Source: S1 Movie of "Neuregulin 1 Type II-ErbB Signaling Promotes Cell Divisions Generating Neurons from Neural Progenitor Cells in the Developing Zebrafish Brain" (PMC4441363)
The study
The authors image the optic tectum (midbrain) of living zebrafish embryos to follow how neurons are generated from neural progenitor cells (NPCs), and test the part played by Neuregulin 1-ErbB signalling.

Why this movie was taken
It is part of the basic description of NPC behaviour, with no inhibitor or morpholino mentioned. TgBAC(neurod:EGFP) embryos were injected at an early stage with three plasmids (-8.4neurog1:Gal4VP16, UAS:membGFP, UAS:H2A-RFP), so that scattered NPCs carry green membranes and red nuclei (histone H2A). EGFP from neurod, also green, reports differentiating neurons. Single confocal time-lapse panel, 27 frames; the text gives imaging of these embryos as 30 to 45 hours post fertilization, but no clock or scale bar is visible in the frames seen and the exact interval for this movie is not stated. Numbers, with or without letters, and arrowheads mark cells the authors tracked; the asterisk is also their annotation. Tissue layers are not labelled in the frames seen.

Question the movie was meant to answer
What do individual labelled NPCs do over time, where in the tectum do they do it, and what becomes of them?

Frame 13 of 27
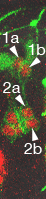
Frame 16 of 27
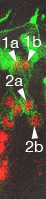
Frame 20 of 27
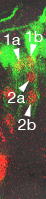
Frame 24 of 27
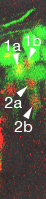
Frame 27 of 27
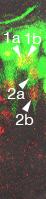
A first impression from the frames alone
GFP fills the deeper sister first: 1a lags behind 1b in position but leads it in GFP. Frames: 1a leads 1b basally until about frame 14, the two are level in frames 15 to 17, then 1b is nearer the pial side through about frame 26. 1a dips away in frames 21 and 22 before catching up by frame 27. During that lag 1a's nucleus becomes the more strongly GFP-filled. Inference: if arrival in the basal layer triggered neurod, the more basal sister should fill first. The order fits a cell-intrinsic clock, or an effect of 1a's earlier arrival, better than instantaneous depth. Bright bodies beside 1a could contaminate the comparison.

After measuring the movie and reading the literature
In one pair, the deeper sister was greener
In one pair of newborn sister cells in a fish midbrain, the one lying deeper for about an hour was clearly greener with a neuron reporter, but it had been first to reach the outer layer, so the movie cannot tell an internal timer from a delayed response to that earlier arrival.

The tests that would settle this, a z-stack and more sister pairs, cannot be run here. What follows is one pair: 1 of 2 sister pairs in this movie, with no usable case in three other movies.

Sisters 1a and 1b come from one division below the neuronal layer of the zebrafish tectum. 1a climbs first, the two draw level in frames 15-17, and 1a then lies deeper. Tissue tilt could explain the lag in frames 18-20 and 27, but not in 6 of 6 frames from 21 to 26. Over frames 16-27 1a is the greener sister in 12 of 12 frames, 11 of them beyond placement error; for example 174 against 98 at frame 23. Late values clip, so the gap is a minimum.

Is the green really 1a's? Before frame 21 a bright neighbour prevents an answer. Later, tissue below 1a brightens and darkens as 1a dips and rises. A drift control gave a mixed result: the deep edge of green follows 1a relative to its sister at two fixed brightness levels (r 0.94, 0.81), but less well for a half-maximum edge (0.67), which follows 1b equally in raw position. I take 1a's ownership as probable, not proven.

The cause is untested. 1a reached the outer zone 94 minutes before 1b, and its GFP runs 23 to 82 minutes ahead depending on threshold. Among all four tracked cells, GFP rank at the end equals order of arrival. Because EGFP appears late and persists (established knowledge), brightness at frame 22 may report the period when 1a was the more basal. Response to present depth alone is disfavoured for this pair; an internal timer and a delayed effect of arrival are not separated. The finding's title also leaves out that 1a was first to the layer and may have led in GFP then, although that early reading is unreliable.

Pair 2 shows no reversal: the basal sister is the brighter. S4 and S5 use another reporter after inhibitor washout and show no clear early sister.

The source paper prints the decisive frame in Fig 1I without comment; Figs 3, 6 and S1, S2 do not address it. The nearest published case, in Attardo and colleagues, is a mouse sister that moves back apically and enters the layer later yet lights up first. Nerli and colleagues report that commitment in zebrafish retinal sisters is not set by basal position. What remains new is a single tectal example.

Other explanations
1. Neighbour or out-of-plane GFP over 1a: 20%. For: bright bodies touch 1a, its reading falls at frame 15, and the half-maximum edge follows 1b as well as 1a. Against: the box series and fixed-threshold edges relative to 1b (r 0.94, 0.81).

2. Position-blind timer: possible. For: 6 of 6 secure frames put the greener sister deeper. Against: 1a also arrived first, and arrival order matches GFP order in 4 of 4 cells, so it gains nothing over history.

3. Instant response to current depth: under 5%, on this pair. It was a weak rival anyway because of reporter delay.

4. Identity swap when the pair rotates in frames 13-17: about 5%. Keeping labels needs steps of 0.7-6.1 px; swapping needs 7.2-10.7 px. Fig 1I labels agree.

5. Tissue tilt: can explain frames 18-20 and 27, not 21-26. A z-offset between sisters is not excluded.

6. Extra membrane GFP in 1a: unlikely. Nuclear readings were low in both after division (f4-6: 7-12 vs 8-22).

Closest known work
Nearest: PMC2398773 (Attardo 2008, opened). In mouse cortex slices, Fig 4A follows a basal-side division; the left daughter shows Tubb3-mGFP first (24 vs 72 min), moves transiently apically and enters the neuronal layer later (152 vs 64 min). Same: sister lagging in position leads in reporter. Differs: species, tissue, reporter, and there the leading sister had not arrived first, so that case separates reporter from arrival better than this one.

PMC7679139 (Nerli 2020, opened): zebrafish retina; the authors conclude Ath5 commitment is not set by basal position. The more basal sister is Ath5+ in 27/35 divisions and Ath5- in 8/35. Same: position against commitment in sisters. Differs: progenitors one cycle earlier, fate and not timing.

PMC6372210 (Cau 2019, opened): zebrafish pineal sisters activate a BMP reporter at different times, dependent on Notch. Same: asynchronous sisters. Differs: pathway, no depth comparison.

PMC9799969 (V2a/V2b sisters): abstract only.

Left as new: one zebrafish tectal neurod:EGFP example.

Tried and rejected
Half-maximum edge correlation as proof that green belongs to 1a: dropped, since it correlates as well with 1b (0.93 vs 0.91) and falls to 0.67 relative to 1b. A left-body landmark for drift jumped at frame 25 (66 to 80), so it was not usable. Frames 10-14 as firm proof that 1a led while basal: rejected because of the fall at frame 15. Frames 18-20 and 27 as depth reversal: rejected after tilt correction. Pair 2 as a repeat: rejected, basal and bright go together. S4 and S5: cell interiors inspected, not quantified, since membrane GFP and overlying neurons overlap them and the reporter differs. Search for a reporter-delay value: nothing usable.

